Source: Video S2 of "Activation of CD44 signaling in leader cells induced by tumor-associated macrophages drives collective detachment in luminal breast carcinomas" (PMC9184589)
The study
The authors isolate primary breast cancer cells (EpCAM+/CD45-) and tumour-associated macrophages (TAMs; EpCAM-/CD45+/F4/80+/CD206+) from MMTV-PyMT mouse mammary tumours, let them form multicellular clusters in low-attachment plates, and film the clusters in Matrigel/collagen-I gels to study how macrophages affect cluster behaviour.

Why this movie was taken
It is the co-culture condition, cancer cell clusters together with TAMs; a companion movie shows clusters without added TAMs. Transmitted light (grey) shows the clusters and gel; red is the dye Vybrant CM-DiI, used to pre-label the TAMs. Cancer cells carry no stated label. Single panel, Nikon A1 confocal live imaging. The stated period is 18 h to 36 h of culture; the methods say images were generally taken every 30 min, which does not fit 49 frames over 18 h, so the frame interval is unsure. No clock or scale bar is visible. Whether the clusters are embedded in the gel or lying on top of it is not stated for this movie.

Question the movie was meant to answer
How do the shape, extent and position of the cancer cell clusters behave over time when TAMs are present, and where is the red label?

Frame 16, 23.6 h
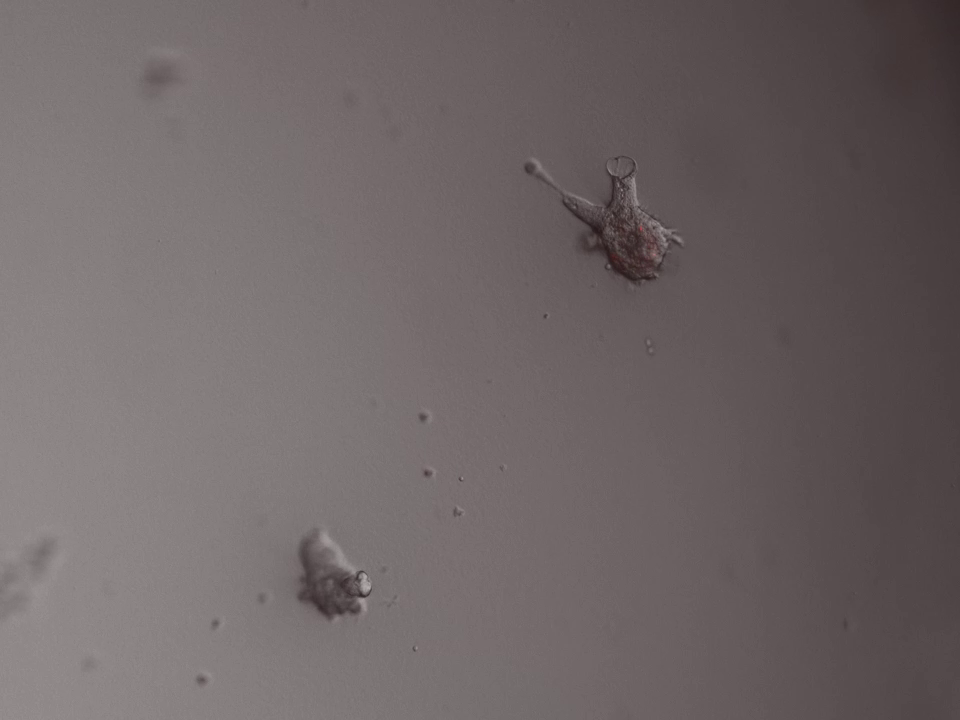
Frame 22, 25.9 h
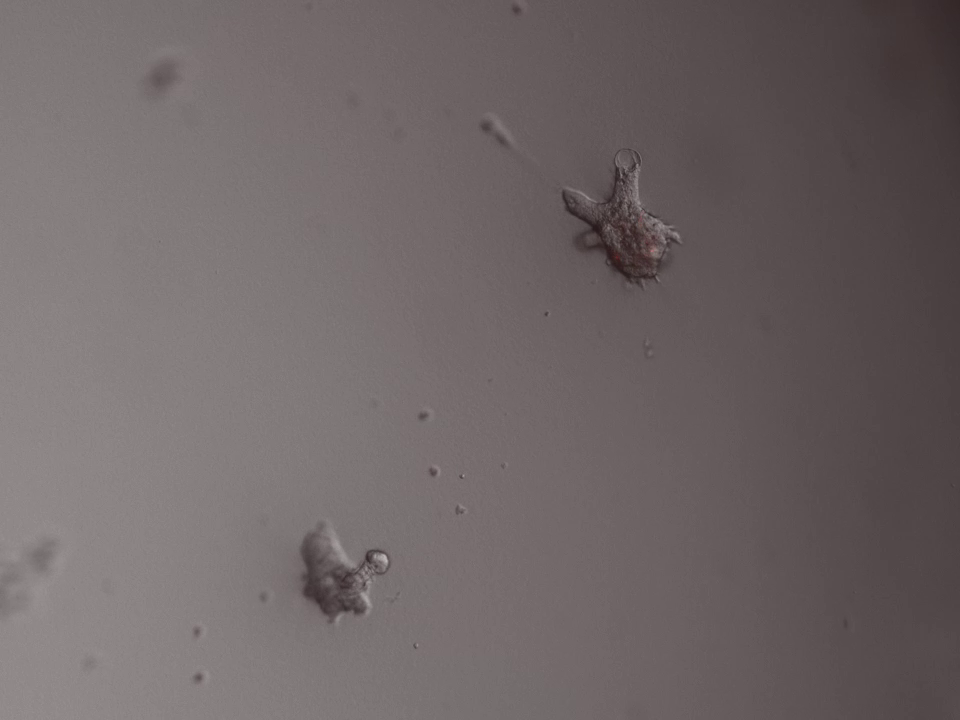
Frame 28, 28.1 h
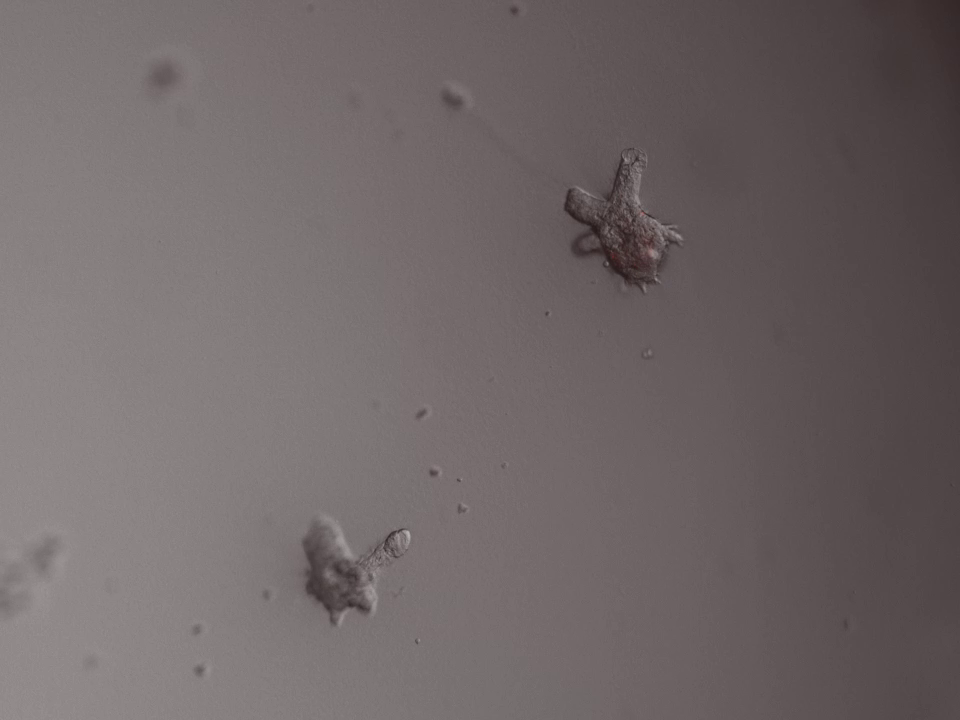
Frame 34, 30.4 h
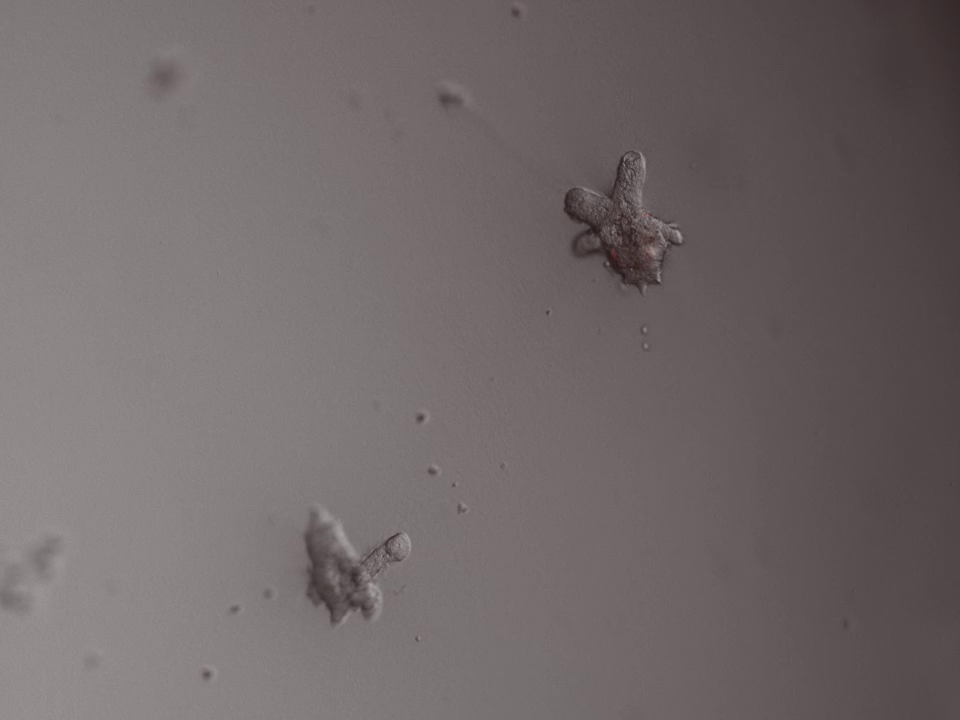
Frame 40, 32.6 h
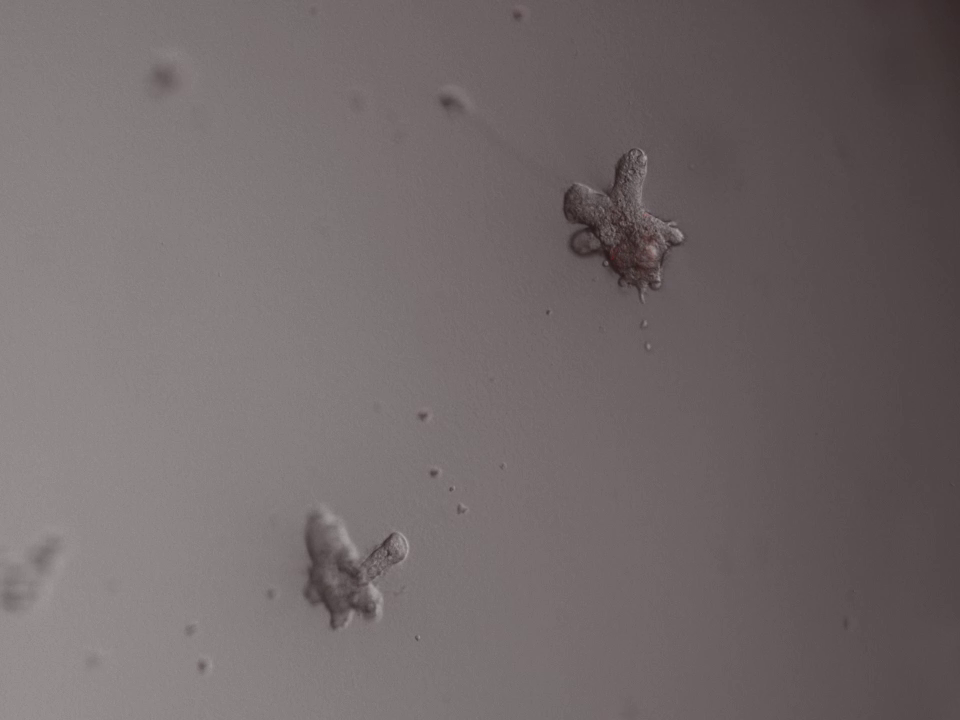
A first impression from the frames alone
Strands advance by swell, fill, extend: a clear cap forms first, then granular material moves into it. Both clusters make a smooth, clear, sharply bounded cap on a textured neck. In the upper cluster the cap is clear at about 22.9-27 h and textured by about 28-30 h. In the lower cluster the cap emerges at about 24.8 h, is carried outward until about 27-28 h, pauses while it fills until about 34 h, and then the stalk becomes longer and slimmer. The caps last for hours, far longer than ordinary blebs. This is the same sequence in two separate clusters. A pressure-driven swelling, or a fluid pocket opened in the gel, might make the space that cells later occupy (inference). The upper stalk fills without advancing, so filling alone does not cause extension.

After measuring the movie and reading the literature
Clear bubble rides one growing tumour finger
In one of four tumour-cell fingers that could be followed, a clear, thin-walled, partly divided bubble rode the tip while the finger grew, then shrank and was replaced by granular material as growth stopped; the other three fingers did not show this.

What failed comes first. The proposed order, a clear cap swells, fills and then the strand extends, was seen in none of the four strands I could follow. A measurably clear cap appears in one of four, and in none of three other movies. What the cap is, and whether it pushes, cannot be tested here: there is no membrane, nuclear or 3D information and no perturbation.

In that one stalk, on the upper cluster, the cap is real. It is a thin-walled balloon crossed by at least one line on a granular neck. Its interior is much smoother than the neck, though still rougher than gel, and close to gel in brightness. When the measuring discs are shifted, the median texture is 2.9-5.7 up to frame 23 and 9.7-15.0 from frame 27, against about 8-12 in the neck; a few shifted discs overlap the neck range where they touch the line or rim. A nearby gel speck stays in focus.

The cap is present in the first frame, so its swelling was not filmed. It rides forward as the tip moves from 91 to about 124 px by frame 27, shrinks, and is granular by about frame 31, while the tip settles at 117-121 px. So extension happened with a clear cap and filling came near arrest. The tip had already slowed before filling, which loosens that link.

The lower stalk advances, pauses and advances again, but its bright knob is as textured as its neck throughout and becomes smoother, not fuller, during the pause. The left strand extends as a tendril and later thickens; the right grows from thin points into a blunt lobe. Neither has a clear cap. S3 and S4 make pointed, fibrillar protrusions; S1 makes no strands and cannot test the idea.

The best reading, for this stalk only, is a fluid-rich tip compartment: swollen clear cells or a vacuole or lumen. A giant bleb, dying ballooned cells or a gel pocket remain possible.

The paper shows this cluster at 18 and 36 h (Fig. 2B) and reports invasive fingers, but the text, Figs 3, 4 and 6 and the supplement legends contain nothing on the cap. Swelling-driven outflow from cancer aggregates (PMC8867140) is the nearest opened precedent; water-swollen sprouting tip cells are also known (PMC11841990). What remains is a single-case time course, of modest interest.

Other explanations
1. Stable giant bleb(s), about 0.15. For: smooth round front. Against: internal line, hours-long life, spans the whole multicellular stalk. Not tested: cortex and myosin.
2. Degenerating or ballooned cells carried at the tip and later cleared, about 0.15. For: ghost-like outline, shrinkage, occurrence in one stalk only. Against: nothing decisive; no death marker. The cap would be a passenger.
3. Fluid pocket opened in the gel, about 0.1. For: interior brightness near gel. Against: curved wall bulging wider than the neck, internal line, whole object moves about 30 px with the tip. Not excluded.
4. Focus effect, about 0.05 for the upper cap. Against: sharp outline, speck correlation at least 0.93. For the lower knob focus and shading effects are substantial (oblique shading, body blurred, tip leaves focus at frames 45-47).

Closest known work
Nearest opened: PMC8867140 (passages), swelling- and pressure-driven bursts of HeLa aggregates in soft 0.5 mg/ml collagen. Same: swelling linked to outward collective movement of tumour cells. Differs: rapid burst of many cells within 8 h, absent in denser collagen.
PMC11841990 (passages opened): aquaporin-mediated water inflow enlarges zebrafish endothelial tip cells and aids sprouting. Same: water-swollen cell leading a strand. Differs: normal endothelium, no clear cap later replaced.
PMC4328143 (abstract only): stable-bleb migration of single zebrafish progenitors; balloon-like persistent front, but not collective.
PMC11269295 (abstract only): lumen formation, including fluid intake, in branched pancreatic cancer-derived organoids; no tip cap stated.
A remembered report of swollen cells at MCF10A invasive tips (Han and colleagues, 2020) was searched for, not found, and stays an untested lead.
Left as new: only the time course of a long-lived, partitioned clear cap at one tumour-strand tip, and its replacement near the time advance ends.

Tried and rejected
- First speck tracker rounded slow drift to zero; replaced by a fixed first-frame template.
- First lower-stalk axis missed the stalk; redrawn.
- Automated upper tip at frames 9-12 dropped (speck meets cap).
- The texture band behind the tip includes the rim; interior discs used instead, then shifted and resized to test hand placement: result holds for medians, with some overlap at the line and rim.
- 'Same sequence in both clusters' rejected.
- 'General step in strand growth' rejected: two further strands have no clear cap.
- Stage order in S1 not testable (no strands).

